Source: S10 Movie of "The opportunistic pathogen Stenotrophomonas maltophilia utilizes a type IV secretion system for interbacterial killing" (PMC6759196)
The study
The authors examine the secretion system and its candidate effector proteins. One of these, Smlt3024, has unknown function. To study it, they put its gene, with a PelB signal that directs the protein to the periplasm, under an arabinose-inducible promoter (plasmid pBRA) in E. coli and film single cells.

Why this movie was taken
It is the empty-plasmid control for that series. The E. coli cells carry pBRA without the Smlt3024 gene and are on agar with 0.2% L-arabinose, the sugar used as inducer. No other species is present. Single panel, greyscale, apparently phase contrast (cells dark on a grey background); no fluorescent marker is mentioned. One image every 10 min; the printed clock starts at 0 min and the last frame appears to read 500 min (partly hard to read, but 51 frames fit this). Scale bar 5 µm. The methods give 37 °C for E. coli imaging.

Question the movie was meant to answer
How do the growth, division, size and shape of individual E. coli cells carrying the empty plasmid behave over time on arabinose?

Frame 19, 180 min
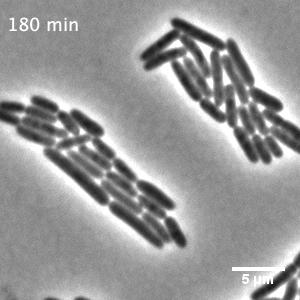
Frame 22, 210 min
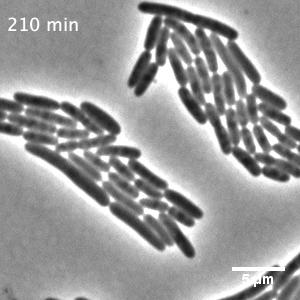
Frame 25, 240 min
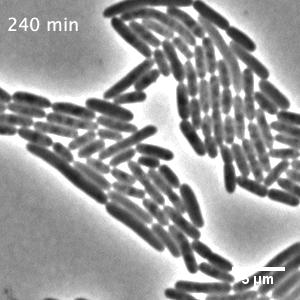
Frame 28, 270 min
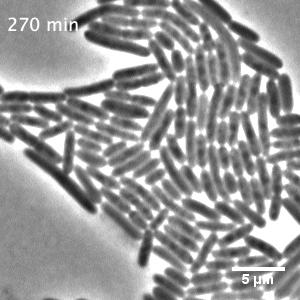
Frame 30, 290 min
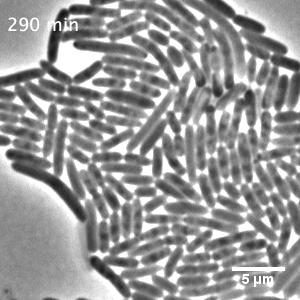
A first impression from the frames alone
One sister probably lyses in the same 10 min in which its still-adjacent sister darkens. Seen: the roughly 7 µm sister is present at 240 min, and only a faint smear marks its place at 250 min. In that same interval the other sister turns darker and reaches about 8.7 µm, while touching neighbours from other families look unchanged. Inference: two independent failures in one interval would be a coincidence. The sisters may still have been joined through an incompletely separated pole, perhaps a shared outer membrane or periplasm. Then a breach in one could have collapsed turgor in the other. A shared inherited defect, or an external trigger acting only on this family, could also explain it. The survivor had already begun shortening by 240 min, which argues for earlier shared damage.

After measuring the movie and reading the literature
Stalled sister bacteria: one bursts, one shrinks darker
In a single pair of E. coli sisters that had both nearly stopped growing, one burst and the other, already shrinking, turned darker for about 40 minutes, which looks more like trouble they already shared than like one cell's death damaging the other.

This rests on one pair of sisters in one movie, and the decisive tests of the proposed coupling, whether the poles were joined and whether either cell lost turgor, cannot be made from these images.

The paper says that empty-plasmid cells on arabinose grew normally. One pair on the outer edge did not. Their mother divided at about 130 min into daughters of 5.5 and 5.8 µm. The lower reached 6.4 µm by 150 min and then barely lengthened. The upper grew to 9.8 µm by 220 min without dividing and then began to shorten.

Between 240 and 250 min the lower sister lysed: its dark body vanished, its inner neighbour moved out into the space, and a pale ghost stayed at the edge until at least 310 min. In the same interval the upper sister made its largest step darker, mean grey 53.7 to 46.3, most strongly at the facing pole; the inner touching cell did not. The first reader's observation therefore stands.

It is less exceptional than it looked. Among other margin cells linked between frames, 2 of 27 steps in this movie were as large, one of them in the same interval, and 0 of 16 in the glucose movie. Darkening together with shortening occurred in none of the 43.

Coupling through a joined pole fares poorly. The upper sister was shortening from about 220-230 min and slightly darker by 240 min, while the lower was whole. It lost no extra length in the lysis interval, and its grey value recovered by 300 min. Against my own reading, the largest darkening does coincide with the lysis and is graded towards the lost cell. Part of that may be optical, since losing a dark neighbour changes phase-contrast shading (inference).

I favour, at about even odds, an impairment both sisters already carried, ending in two different ways. That it was inherited is untested. Stalling alone is not sufficient, as two other edge cells stalled without darkening. The colonies were also meeting just then and many cells turned, so a mechanical trigger remains open.

No second lysing pair appeared in the frames sampled from the two companion movies. Fig 4G prints frames of this movie without comment on the pair. Lineage-shared slow growth before death is known in E. coli under streptomycin (PMC3527273), and ghosts beside cells that leak but stay dark after osmotic shock (PMC3869158). What remains new is a single unstressed example.

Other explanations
1. Optical, about 20% as the main cause of the darkening and probably a contributor. In phase contrast a cell looks darker when a dark neighbour is lost. For: gradient towards the lost cell; 2 of 27 other margin links in this movie also darkened by 7 or more, one in the same interval. Against: some darkening with the sister still present, spread to the far half, reversal by 300 min; it does not explain the shortening.

2. External or mechanical trigger on both, about 12%. For: the colonies were meeting and many cells reoriented at 240-250 min; another margin cell darkened by 15 in that interval. Against: the two far margin cells and the inner touching cell did not; shortening began by 230 min.

3. Breach through a still-joined pole collapses the sister's turgor, about 8%. For: largest darkening in the same interval, graded to the shared pole. Against: no extra length loss then (-0.2 µm, as in neighbouring intervals), earlier onset, 110-120 min since division, a junction much lighter than the cells (109-143 against about 50), recovery. That brightness is diffraction-limited and cannot prove the poles open or joined.

4. Two unrelated failures, about 8%.

5. Division or displacement instead of lysis, about 2%: neighbours are accounted for and a ghost persists.

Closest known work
Nearest: PMC3527273 (opened at passages). E. coli microcolonies under low streptomycin: slow growth and death run in sub-lineages, and commitment can precede death by up to 3 generations. Same: impaired growth before death in relatives. Differs: antibiotic stress, death as gradual loss of contrast, no touching pair with one lysed and one darkened. Left as new: only one example, without added stress, of two sisters stalling and then reaching different end states within one 10-min interval.

PMC3869158 (opened at passages): osmotic shock of E. coli lacking mechanosensitive channels; some cells burst to cell-shaped ghosts, others leak small proteins but stay phase dark. Same: ghosts and surviving dark cells. Differs: imposed shock, single trapped cells, no sisters.

PMC8372035 (opened, word search only): single-cell beta-lactam lysis; no passage on sisters or neighbours found. PMC546042 (opened): only the start of a synopsis returned. PMC4458516 and PMC12440217 (search openings only): outer-membrane constriction and daughter separation. Nine searches returned no report of one sister darkening as its adjoining sister lyses; that is a limited search.

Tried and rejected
Drift, background and display change: excluded. Focus: edge sharpness is highest at 250 min (54.9 against 46-53 nearby), but the two far control cells did not darken with it; a small contribution remains possible. Division mistaken for lysis: rejected. Upper-sister width: unreliable beside touching cells, not used. Neighbour traces that jumped cells: discarded. The claim that the survivor is uniquely dark: rejected, several margin cells are as dark. The claim that no other cell darkened: rejected, 2 of 27 links did. A column mix-up in reading a check (darkest 5% taken for the facing third) was corrected with a check. The automatic margin linking is sparse (27 and 16 links) and did not include the long survivor after 200 min, so the comparison uses core medians for controls and traced core means for the survivor.

